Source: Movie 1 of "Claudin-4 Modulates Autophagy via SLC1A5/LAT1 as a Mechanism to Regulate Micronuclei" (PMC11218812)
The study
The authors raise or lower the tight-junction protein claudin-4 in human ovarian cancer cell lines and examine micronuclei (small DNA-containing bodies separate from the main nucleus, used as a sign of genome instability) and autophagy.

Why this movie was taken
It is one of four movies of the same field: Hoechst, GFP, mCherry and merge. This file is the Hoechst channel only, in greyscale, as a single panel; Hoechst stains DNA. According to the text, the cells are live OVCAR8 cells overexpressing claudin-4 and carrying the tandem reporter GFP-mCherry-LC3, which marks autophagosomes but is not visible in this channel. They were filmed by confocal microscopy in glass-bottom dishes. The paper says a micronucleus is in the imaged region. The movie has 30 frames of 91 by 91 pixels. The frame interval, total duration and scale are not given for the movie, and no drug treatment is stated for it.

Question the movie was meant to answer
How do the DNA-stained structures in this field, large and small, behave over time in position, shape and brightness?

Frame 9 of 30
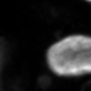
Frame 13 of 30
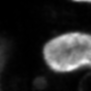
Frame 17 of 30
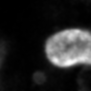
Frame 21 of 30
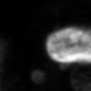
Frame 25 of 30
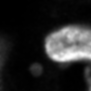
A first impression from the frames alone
The first hollow seems to be filled by a dimmer DNA-stained wedge while the dense chromatin band keeps its bent path. Seen: from about frame 16, and clearest in close-up frames 18-19, the bright lower band still rises along the old concave path. A mid-grey wedge, much brighter than the cytoplasm or the rimmed body, lies between this band and the background. The outer outline therefore flattens before the band does; by frames 20-21 the band is nearly straight, with a thinner grey skirt beneath it. A similar skirt lies below the band in frames 24-28. The notes read the loss of the hollow as elastic recoil. Inference: part of the apparent recoil may be a separate nuclear lobe or sheet, lower in chromatin or out of the plane, sliding into the section below a fold that remains. In that case the bright band would be an internal fold of lamina-bound chromatin rather than the true outer edge.

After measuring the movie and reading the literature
A nucleus refills its dent, outer edge first
In the one nucleus filmed, as a dent beside a green-labelled neighbouring body flattens for the first time, the outer edge runs slightly ahead of the dense DNA band behind it, which is best read as a slanted wall seen in a single optical slice and did not happen at a second, smaller flattening.

The deciding test, a z-stack with a lamin or membrane label, does not exist for this movie, so the lobe proposed by the first reader cannot be ruled in or out. Everything below concerns one nucleus.

The nucleus acquires a hollow in its lower flank at about frame 9 and largely loses it by frame 21. I tracked the dense band and the outer edge separately. Between frames 13 and 16 the edge's hollow shrinks from 5.7 to 3.5 px while the band's stays at 6-7 px. The band then straightens too (7.2 px in frame 15, 4.1 in 17, 2.5 in 21), so it does not keep its bent path. The extra grey strip is 1-3 px wide, about 0.4-1.3 µm, and stands out as extra area mainly in frame 16, less so in the frames named as clearest. Profiles show no second boundary.

The decoupling depends on how it is measured. With the band's centroid or a loosely constrained path, 8 of 8 frames from 14 to 21 exceed all 13 other frames; with the standard path, 6 of 8; with heavier smoothing, a lower or a higher edge level, 2, 1 and 0 of 8. The mean excess is higher in frames 14-21 with all seven definitions. A second, smaller flattening (frames 26-30) shows no such excess, so the effect is in 1 of 2 events.

The GFP channel supplies context. A rounded GFP-bright body with a dim Hoechst rim reaches the hollow at about frame 9, and its edge follows the nuclear contour in frames 10-15. That it is a neighbouring cell and that it makes the dent are inferences. From frame 14 its GFP edge is broader and overlaps the Hoechst edge more, and the nuclear edge is shallower in the hollow even before the strip appears. I therefore prefer a slanted wall cut by one optical section, with some dimming of the dense clumps at frame 16. Against this: the Hoechst edge width is unchanged at frames 16-20, and GFP in the strip does not step up at frame 16 and is higher still in frames 22-27, when the excess bend is mostly gone.

The source paper uses these movies only to follow a micronucleus. The nearest paper opened, PMC13650492, already reports reversible nuclear wrinkling as neighbours approach and part; dents around posts (PMC9376816) are also known. What remains new is the edge-before-band order in a single event; I give it about 7%.

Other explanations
(a) Chromatin rearrangement only: dense lamina-side clumps dim or move inward while the true edge flattens. For: ridge brightness in the hollow falls 213 to 198 in frames 15-16, then recovers, so part of the frame-16 peak is a bright spot fading. Against: the outer edge also changes then. About 0.22; overlaps with the best explanation.

(b) The reader's reading, a separate lobe or sheet sliding in below a persisting internal fold. For: edge and ridge decouple in frames 14-21. Against: no second boundary in profiles, the band also straightens, and the strip is interior-grey and only 1-3 px wide. About 0.1.

(c) Chromatin-poor bleb. Against: the strip follows the whole hollow, with no neck or dome. The dim nub (frames 18-30) is a different feature. About 0.03.

(d) Focus drift or measurement definition alone. Against: the small round body stays at 42-47 grey levels in frames 13-21. For: left-pole edge slope falls 34.8 to 22.6 over frames 13-21, and the excess separates cleanly with only 2 of 7 definitions. About 0.05.

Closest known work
Nearest opened: PMC13650492 (passages). Live MCF10A nuclei at low density wrinkle transiently as neighbouring nuclei come close, and smooth as they move apart. Same: reversible envelope folding with neighbour contact. Differs: lamin-B1 label, many cells, no band-versus-edge comparison in the passages read. What is left as new is only the edge-before-band order, in 1 nucleus and 1 of 2 flattenings.

PMC9376816 (opened by passages): transient deep local invaginations around microposts. Same: local dent and recovery. Differs: artificial posts.

PMC6627020 (opened by passages): nuclear recoil after pores. Differs: 3D confinement, whole-nucleus rounding.

PMC10907354 (opened by one passage): entosis, crescent host nucleus around an inner cell. Possible context; no vacuole is shown here.

PMC11883270 (abstract only): blebs have about half the DNA density. Differs: no dome here.

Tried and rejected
Column-wise argmax ridge: jumps between clumps and exaggerates frame 16 (9.6 vs 3.6 px); replaced by a continuous path (6.5 vs 3.5). Seven definitions compared: three (edge at 60, edge at 140, heavier smoothing) do not separate frames 14-21 from the rest. Upper flank as control: no continuous band, unusable. GFP level in the strip as overlap test: no step at frame 16; counts against. General chromatin 'memory' after release: dropped as a general claim because the second flattening shows no excess. Frame 10 failed in a check. Micronucleus maxima used only for frames 13-21, as other frames are contaminated by the main nucleus.

